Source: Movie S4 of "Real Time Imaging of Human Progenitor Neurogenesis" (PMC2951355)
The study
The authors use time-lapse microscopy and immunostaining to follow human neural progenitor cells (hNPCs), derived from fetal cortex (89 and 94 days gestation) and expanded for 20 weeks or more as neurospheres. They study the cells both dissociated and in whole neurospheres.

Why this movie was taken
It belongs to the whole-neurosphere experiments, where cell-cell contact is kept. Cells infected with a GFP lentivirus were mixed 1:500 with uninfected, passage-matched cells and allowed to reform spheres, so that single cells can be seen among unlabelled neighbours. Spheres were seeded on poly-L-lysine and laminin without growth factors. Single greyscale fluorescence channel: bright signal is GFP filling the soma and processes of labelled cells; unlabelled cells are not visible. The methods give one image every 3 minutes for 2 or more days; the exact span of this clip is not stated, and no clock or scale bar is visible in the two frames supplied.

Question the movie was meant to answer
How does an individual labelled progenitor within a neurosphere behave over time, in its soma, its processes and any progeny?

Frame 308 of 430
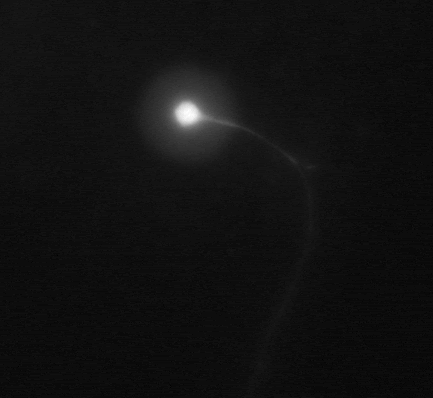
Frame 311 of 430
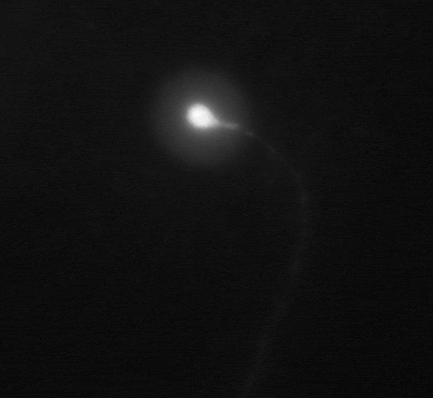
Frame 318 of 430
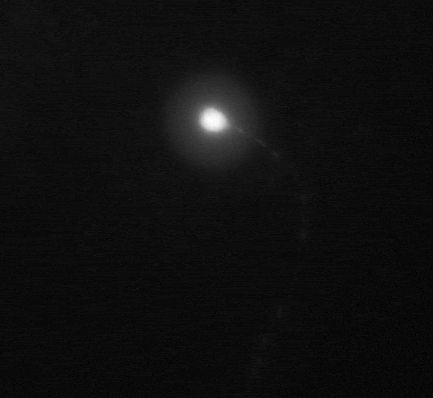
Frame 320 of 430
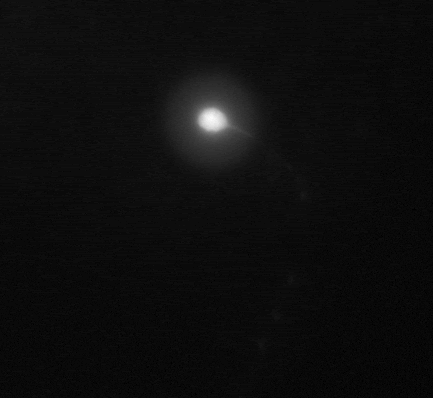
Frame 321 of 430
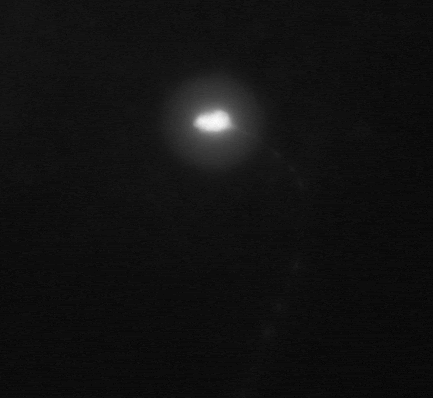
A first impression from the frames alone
Abrupt soma jump toward the dominant process about 40 minutes before cleavage, in a long-expanded neurosphere cell. Seen: after about 15 h of only slow creep, the soma advances about 1.3 of its widths between roughly frames 304 and 318, stops, then notches and elongates at 321. Known: human basal (outer) radial glia jump just before dividing, into the thicker process when they have two. Inference: this cell, many weeks out of tissue and without growth factors, may still run that pre-mitotic programme. The soma then becomes compact and divides without moving again, so ordinary migration explains it poorly. Passive recoil after loss of the rear process remains a rival.

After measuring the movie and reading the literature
Human neural progenitor jumps along its process before dividing
In one filmed cell, a human brain progenitor from a months-old culture sat almost still for about 15 hours, slid about one and a half body widths along its long process in roughly 40 minutes, and then divided, which resembles a known behaviour of outer radial glia but has not been shown here to be that programme.

What cannot be tested comes first: this movie has no nuclear marker, no outer-radial-glia stain and no contractility block, and one of the paper's three asymmetric radial-glia divisions goes against the proposed direction.

The movie follows one GFP-labelled radial-glia-like progenitor inside a neurosphere. For 303 images its cell body barely moves: the largest displacement over any 14 images is 5 px. Between images 304 and 318 it travels 39.5 px, about 1.6 of its own diameters, fastest between 307 and 311. It pauses briefly and elongates to divide at 321. The stamps of Fig. 5E-G fit 3 min per image, so movement starts about 45 min before division. Drift and shape change do not explain it: the far part of the process stays put and both edges of the cell body advance.

The cell body moves along its dominant process, which shortens and straightens rather than buckling, suggesting, but not proving, a pull from the front. The thin rear process vanishes at image 307, as the fast phase starts. Slight straightening precedes that loss by too few images to say what triggers what.

In Movie S1, a dissociated cell, the rounded cell body runs about seven diameters along its long process, beginning before cleavage and continuing through it; the authors labelled this 'Process retraction'. In Movie S5 the asymmetrically dividing cell first advances, then while rounding moves back about 2.9 diameters, away from its outward process. In Movie S3, a symmetric division, the cell loses both processes and rounds almost in place. So abrupt displacement is seen in 3 of 3 asymmetric divisions, along the kept long process in 2 of 3, and in 0 of 1 measurable symmetric division: too few to link it to division type.

The best single reading (about 50%) is 'jump and divide', or mitotic somal translocation, known for human outer radial glia. The close rival (about 40%) is that a rounding cell releases its weaker attachment and is drawn toward the stronger one. S5 favours the rival; S1 and the straightening here lean toward a jump.

The source paper shows this cell but starts its panel after about 60% of the jump and never describes the movement. The behaviour is established in dissociated human fetal cells (PMC7467727) and, according to a review, in organoids and glioblastoma. What is left is a modest extension: something like it can occur after 20 or more weeks of expansion. The next test is to measure jump distance, direction and division type in all 63 recorded sphere divisions.

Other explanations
1) Rounding plus release: the weaker process lets go as the cell rounds and the soma is drawn to the process still anchored, with no dedicated jump programme (~40%). For: rear process disappears at 307, as the fast phase starts; motion decelerates like a relaxation; in S5 the outward process is lost and the soma goes back 131 px (2.9 diameters) between file frames 491 and 512 while rounding, neighbours fixed; the S1 authors label that motion 'Process retraction'. Against: slight straightening before rear loss; in S3 both processes are lost and the soma rounds with <6 px displacement, though even loss on both sides would also give little motion. The two mechanisms overlap and this movie cannot separate them.
2) Ordinary saltation coinciding by chance with mitosis (~6%): no comparable step in 303 earlier frames of this one cell; other interphase RGs were not tracked systematically.
3) Push from behind (~3%): would be expected to buckle the process ahead, but it straightens.
4) Stage or sphere movement (~1%): distal process fixed.

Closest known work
Nearest opened: PMC7467727 (passages). Dissociated primary human cortical progenitors, GFP-labelled; oRG cells identified by 'jump and divide' mitotic somal translocation, jump distance measured; cites Ostrem 2014 and Hansen 2017 for a Rho-ROCK requirement. Same: human fetal cortical cells in culture, sparse GFP, jump then division. Differs: primary tissue dissociated for imaging, not cells expanded 20+ weeks as spheres. That culture history is all that is left as new.
PMC9237216 (passages): review; MST before mitosis in bRG, also in GFP-electroporated organoid radial glia and bRG-like glioblastoma cells.
PMC5290330 (passages): human neuroepithelial cells retract the basal process at mitosis, cytokinesis a mean 37.3 min after retraction begins; RG keep theirs. Similar timing, but retraction rather than a jump along a retained process; relevant to rival 1.
Not opened: PMC4127493 (Ostrem 2014; known only from the reference list) and Hansen 2010.

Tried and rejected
Stage drift, duplicated frames, saturation and shape change posing as movement. Earlier jumps in the same cell: none; the same tracker finds the 304-318 jump. Rear process lost well beforehand: no, it vanishes at 307. Dropped from the first draft: that the jump accompanies asymmetric but not symmetric division (3 against 1 is too few, and direction is inconsistent). S5 before its reversal advances ~60 px toward its outward process (file frames 428-484), so it is not simply motionless before mitosis; its clock is uncertain because the file is edited. S5 tracker values after file frame 512 were discarded (locked onto text label). S2 not resolved; S6 only viewed. No firm absolute distance: the Fig. 5 caption gives no bar length; assuming the paper's mean RG area of ~250 um2 gives roughly 30 um.

